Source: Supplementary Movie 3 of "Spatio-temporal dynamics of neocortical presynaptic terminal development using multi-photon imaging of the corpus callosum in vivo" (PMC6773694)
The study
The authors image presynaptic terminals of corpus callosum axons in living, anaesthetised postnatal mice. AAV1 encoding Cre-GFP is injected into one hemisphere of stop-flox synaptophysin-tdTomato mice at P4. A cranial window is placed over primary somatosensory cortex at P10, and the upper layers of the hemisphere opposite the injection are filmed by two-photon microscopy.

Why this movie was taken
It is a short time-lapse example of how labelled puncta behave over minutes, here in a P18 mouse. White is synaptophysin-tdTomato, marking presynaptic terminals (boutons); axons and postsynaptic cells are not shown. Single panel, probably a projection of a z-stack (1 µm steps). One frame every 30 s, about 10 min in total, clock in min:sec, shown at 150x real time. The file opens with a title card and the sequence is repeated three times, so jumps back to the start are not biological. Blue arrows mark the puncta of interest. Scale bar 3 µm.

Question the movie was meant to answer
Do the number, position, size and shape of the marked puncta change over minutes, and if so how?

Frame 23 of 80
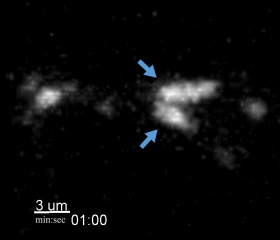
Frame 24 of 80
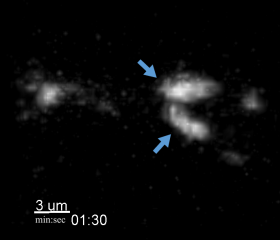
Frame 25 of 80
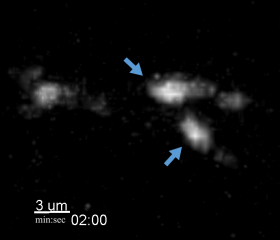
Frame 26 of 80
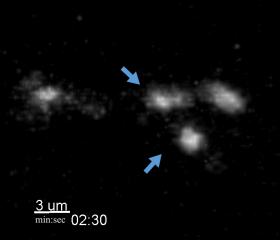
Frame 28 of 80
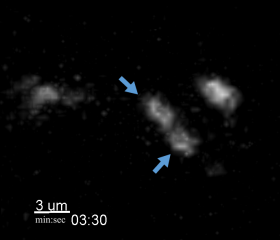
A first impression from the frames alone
The upper cluster's far half appears to be handed to an unmarked neighbour in one 30 s step, before consolidation. Seen: the dim neighbour comes to lie almost against the upper cluster's far tip at 02:00. At 02:30 the upper cluster has lost its far half and about 40% of its signal. The neighbour is about three times brighter in total and extends into the vacated stretch; the earlier measurements give a nearly constant sum. The neighbour keeps its gain for the rest of the recording, so this is not a single-frame flicker. Known: vesicles are shared between neighbouring boutons, but average turnover is only a few per cent per minute. Inference: a large cluster fragment split off and fused with the neighbour as a unit, an event the arrows do not mark. Against this, the upper cluster's edge shows line-to-line jitter at 02:30, and a local tilt in focus could brighten one body while dimming the other.

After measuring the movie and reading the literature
Part of one bouton seems to join another
Once, in one half-minute step in one mouse, a bright cluster of synaptic-vesicle label lost about 44% of its signal while a dim cluster beside it became about three times brighter and stayed so, as if a piece had moved across, but flattened images from the edge of the imaged volume cannot prove a transfer.

Boutons in developing cortex are thought to change size by sharing vesicles, splitting and merging. The question was whether an unmarked handover between two boutons occurs just before the merger this movie was made to show. The tests that would settle it, raw z-stacks and an axon label, are not available, so what follows is one event with an untested cause.

The pixel change is real: one pair, one of 19 steps, one movie. Between 02:00 and 02:30 the upper cluster lost 44% of its displayed signal and the dim neighbour gained 3.4-fold. Their sum changed by 1%, the left cluster fell 8% and the lower body 20%. The result holds across thresholds, the gain lasts, and nothing is saturated or duplicated. In movie 2, none of 74 linked steps reached a three-fold gain and no reciprocal pair appeared; one step fell as far as the upper cluster did. It does not repeat in either movie opened, and only movie 2 is measurable.

Several measurements cut against a simple handover. The far tip was already dim at 02:00, the part that stayed in place also dimmed and thinned, the neighbour is two-lobed at 03:00, and the constant sum assumes a linear display.

I give about 45% to a bright sub-cluster moving 2-4.5 µm onto or against the neighbour; the speed fits the paper's mean for this age. About 30 points of that are for true transfer along one axon, the rest for overlap in projection.

The main rival, about 42%, is geometric. The supplement's side views show the right-hand group running into the edge of the z-volume, with the left reference cluster inside it. The changes are ordered along x, as a tilt would give. Later, the neighbour and the merged body vary together (r=0.68, 10 steps), which suggests shared axial motion but also makes opposite changes unusual for a plain shift.

The paper reports division and consolidation, not this event. Its Fig. 4B starts at what matches frame 26, directly after it, so the figure omits that the two 'small puncta' had earlier formed one C-shaped body and that one had just shrunk. The nearest paper opened, PMC3512030, describes moving packets, splitting and reciprocal neighbours in developing inhibitory axons, with the same ambiguity. What remains possibly new is a single bulk step within 30 s in a living brain. I rate it a modest lead: a new case of a known kind, if it is not clipping.

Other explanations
1. Local tilt or z-motion clipping bodies at the stack edge, about 42%. For: Supplementary Fig. S5B, the same sequence, shows the right-hand bodies running into the edge of the z-volume while the left cluster lies well inside it, so the steady left cluster cannot exclude an axial shift on the right. Changes are ordered along x (U -44%, L -20%, N +240%), as a tilt would give. Bodies shift relative to one another by tens of pixels. The right group's total later jumps from 126 to 161 and from 161 to 106, and N and the merged body then co-vary (r=0.68, 10 steps), which suggests axial motion does occur. Against: that same common-mode behaviour means a plain axial shift should change U and N in the same direction; a tilt must reverse sign over about 5 µm, persist for minutes and leave U+N constant by chance.
2. Unmasking in projection by motion between planes, without any biological movement, about 8%. For: U thins along its length. Against: a hidden body coming into view in a maximum projection should raise the sum, which did not rise.
3. Unequal bleaching or noise, about 2%: N gains x3.4 in a bleaching field; 0 of 74 reference steps reach x3.
4. Ordinary vesicle-by-vesicle exchange, about 3%: about 4% of the pool per minute (abstract of PMC2908741), too slow for this step.

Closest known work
Nearest opened: PMC3512030 (keyword passages). Developing cortical GABAergic axons in slice culture, two-photon every 20-60 s: syn-GFP moves as discrete packets, puncta split, and neighbouring puncta show reciprocal intensity changes over tens of minutes; the authors say they cannot distinguish exchange from independent arrival and departure. Same: reciprocal neighbours, packets, the ambiguity. Different: axon label, inhibitory axons, in vitro. Left as possibly new: one apparent bulk step within 30 s, in vivo, in an excitatory callosal projection, n = 1.
PMC7578807 (opened in part): vesicles move in ~1 µm actin-driven bouts and exchange between nearby synapses; no bulk handover in the passages read.
PMC4049477 (opened in part): synaptophysin levels fluctuate at nascent sites; cites vesicle sharing.
PMC2908741 (abstract only): vesicles shared between terminals, ~4% of the pool per minute.
PMC6703545 (in vivo VGLUT1-Venus exchange) and PMC6633291 (presynaptic tenacity): not in the open collection, not read.
PMC6773694: the source paper.

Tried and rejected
Saturation, duplicated frames, loop seams: excluded. Threshold: no consequence; display gamma would weaken only the constant sum. Line jitter at 02:30: not above neighbouring frames. Registration on the faint lower-right body failed (erratic shifts, component contaminated by L) and was not used. A sharp far-half cut at the tip: rejected. An earlier statement that movie 2 bodies vary by at most 45% per step was wrong: the linked steps reach x2.04. Movie 2's dividing body is split inconsistently by watershed and was left out. Movie 2's reciprocal-pair test found none, but it has no independently known exchange to prove its sensitivity; the thresholds were set so that the movie 3 event (x0.56, x3.4) would pass.

